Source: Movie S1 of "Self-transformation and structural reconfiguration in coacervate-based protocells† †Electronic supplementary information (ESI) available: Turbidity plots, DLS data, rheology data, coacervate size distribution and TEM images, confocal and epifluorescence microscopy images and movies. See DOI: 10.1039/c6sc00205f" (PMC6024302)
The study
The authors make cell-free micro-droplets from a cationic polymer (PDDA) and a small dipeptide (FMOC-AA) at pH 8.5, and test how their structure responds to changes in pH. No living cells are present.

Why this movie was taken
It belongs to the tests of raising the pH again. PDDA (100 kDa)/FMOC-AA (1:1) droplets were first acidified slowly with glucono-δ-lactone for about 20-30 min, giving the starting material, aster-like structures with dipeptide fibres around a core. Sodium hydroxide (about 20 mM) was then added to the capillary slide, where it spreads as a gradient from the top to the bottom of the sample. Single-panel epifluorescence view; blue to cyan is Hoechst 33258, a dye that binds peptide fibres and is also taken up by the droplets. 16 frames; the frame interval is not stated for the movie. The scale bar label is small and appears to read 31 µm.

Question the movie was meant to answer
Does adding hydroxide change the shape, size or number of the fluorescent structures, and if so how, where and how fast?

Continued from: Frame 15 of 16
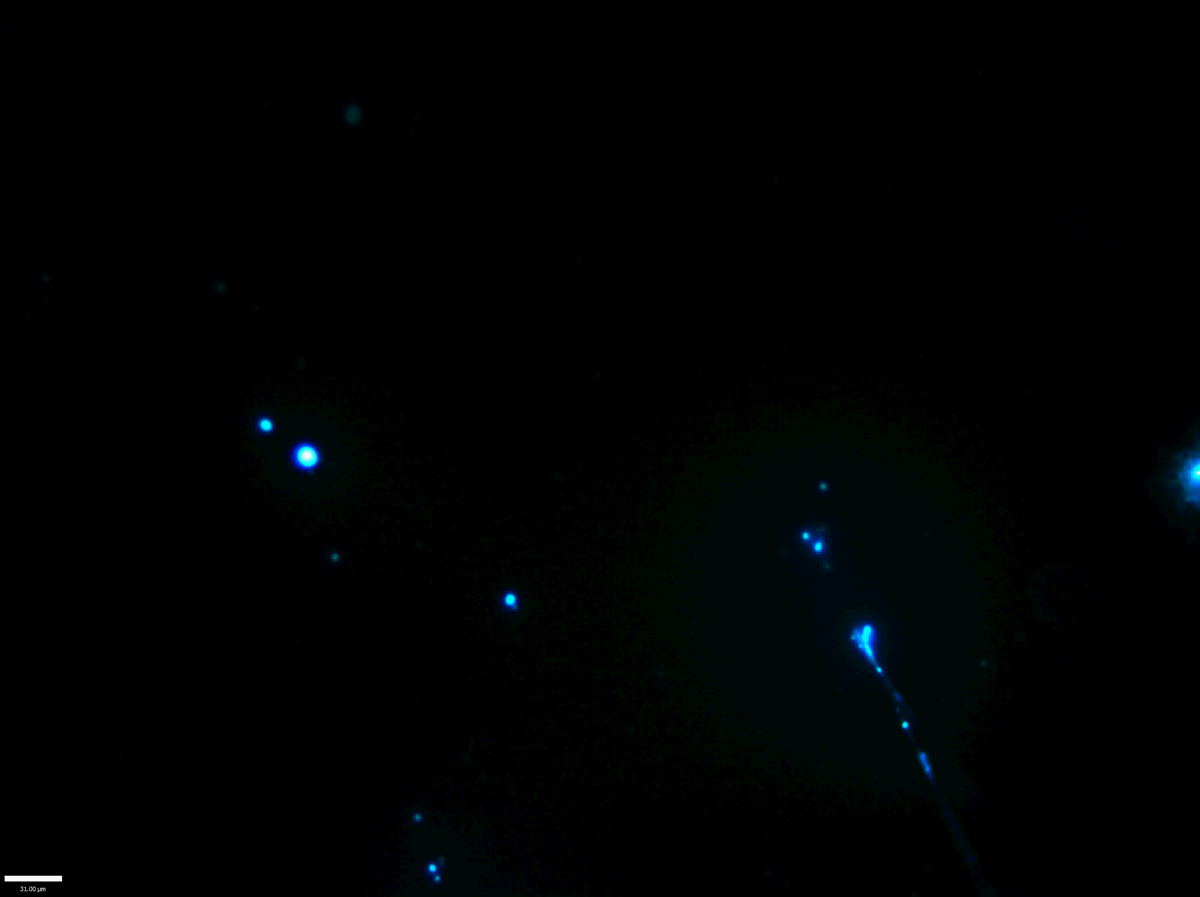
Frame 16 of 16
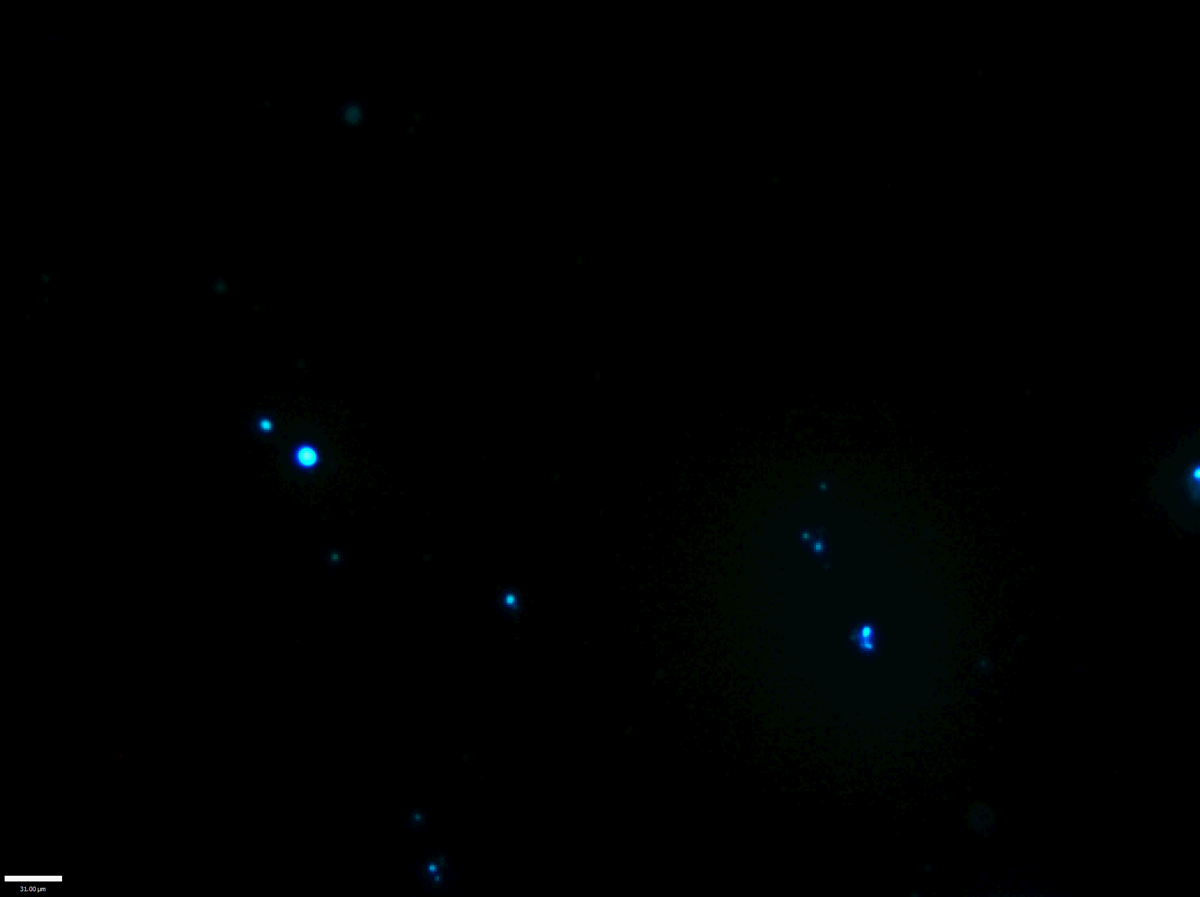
Hydroxide has now removed the last visible fibres, completing the front's passage through this field. The lower-right aster's beaded thread, with about 135 µm in view, vanishes within one interval, along with its beads. The forked remnant becomes a two-lobed body about 14 µm long that neither moves nor enlarges, so the thread probably dissolved or broke away rather than retracting into it. The right-edge aster loses its fibrous halo and keeps a compact core, completing the same sequence of condensing, then stripping. The larger right-hand aster's beads dim again, and the large round body, though dimmer, persists.

A faint haze around the right-hand remnants could be dissolved peptide and dye, or out-of-focus light.

Hydroxide therefore reverses the fibre state, locally and progressively: asters condense, shrink and leave small bodies. The round ones are probably re-formed or surviving PDDA/peptide coacervate. Their small total size suggests that much peptide stayed in solution, although Hoechst cannot measure that recovery.

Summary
These cell-free protocells switch state as FMOC-AA gains or loses charge. Acid had neutralised the peptide, letting it stack into fibres around Hoechst-rich cores (frame 1). Hydroxide should recharge it, dissolving fibres and allowing renewed pairing with PDDA. The frame interval is unknown, so times are frame numbers.

The small upper aster lost its fibres by frame 3. The large mass shrank and resolved into two round bodies by frame 7, and the middle aster was nearly bare by frame 9. The larger right-hand aster condensed by frame 9 and became a triangular remnant by frame 13; the lower-right aster lost its fringe by frame 15. A small bottom-edge aster brightened from frame 9 and was gone by frame 15. The right-edge aster brightened from frame 11, peaked at frame 13 and had lost its halo by frame 16.

Most asters condensed and brightened, then lost fibres, base-facing side first where a side could be told. Strands beaded, broke and vanished, leaving only small bodies, which then dimmed.

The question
Yes: after hydroxide, fibrous asters become compact bodies, smaller than the original asters. The movie answers clearly for shape and size (frames 1, 5, 9, 13 and 16). Number is only partly answered: large structures disappear, and some break into several small bodies (frames 13 and 16), but some of these fade and others drift. Even the two rounded bodies left by the mass shrink and dim slowly rather than holding a fixed size.

The change starts at the upper left and finishes at the right edge, so the front runs obliquely rather than simply top to bottom. Out-of-focus bodies drift away from the base side throughout, so flow may carry hydroxide as well as diffusion. From the middle to the right-edge aster, first brightening advances about 50 µm per frame. The small upper aster collapses within two frames; larger ones take roughly five to eight. Rates in real time cannot be given. Without an untreated control bleaching may contribute, but asters not yet reached lost only about 30% of their displayed signal in the first eight frames while beads already reached by base faded much further, so bleaching alone does not explain the loss. The movie does not prove that remnants are liquid coacervate. A closing transmitted-light frame in the related movie shows round, sharp-edged droplets where bright remnants lie, and other round droplets with very weak Hoechst. This supports a droplet state and warns that a faded body need not have disappeared.

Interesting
First, asters brighten and condense before dissolving (middle aster, frame 5; larger right-hand aster, frame 7; bottom-edge aster, frame 11; right-edge aster, frame 13). Partly recharged fibres may bind PDDA and collapse into a dense shell, concentrating peptide and dye. The sequence is clear here, but the asters in the related movie shrink from its first frame without an obvious bright stage, so it may depend on how fast base arrives. The mechanism is a guess, because pH could also alter Hoechst fluorescence. Labelled PDDA plus a pH dye would test this.

Second, a broad haze surrounds the dim right-hand remnants in frame 16, whereas the brighter round body has little. The two round bodies had a similar haze after their mass collapsed, and it had almost gone by frame 15 while the larger body stayed bright. Glare alone therefore seems unlikely, and recently released peptide or dye is plausible. Confidence is moderate, since out-of-focus material could contribute. Confocal imaging of labelled peptide could track its spread.

Third, one aster can leave several bodies that touch or lie close without visibly fusing (frames 13 and 16). An aster may contain several cores, or its shell may break up into viscous or gel-like droplets. The clusters are clear, but their origin is uncertain. Confocal imaging before base, then photobleaching recovery and forced contact afterwards, would help decide.

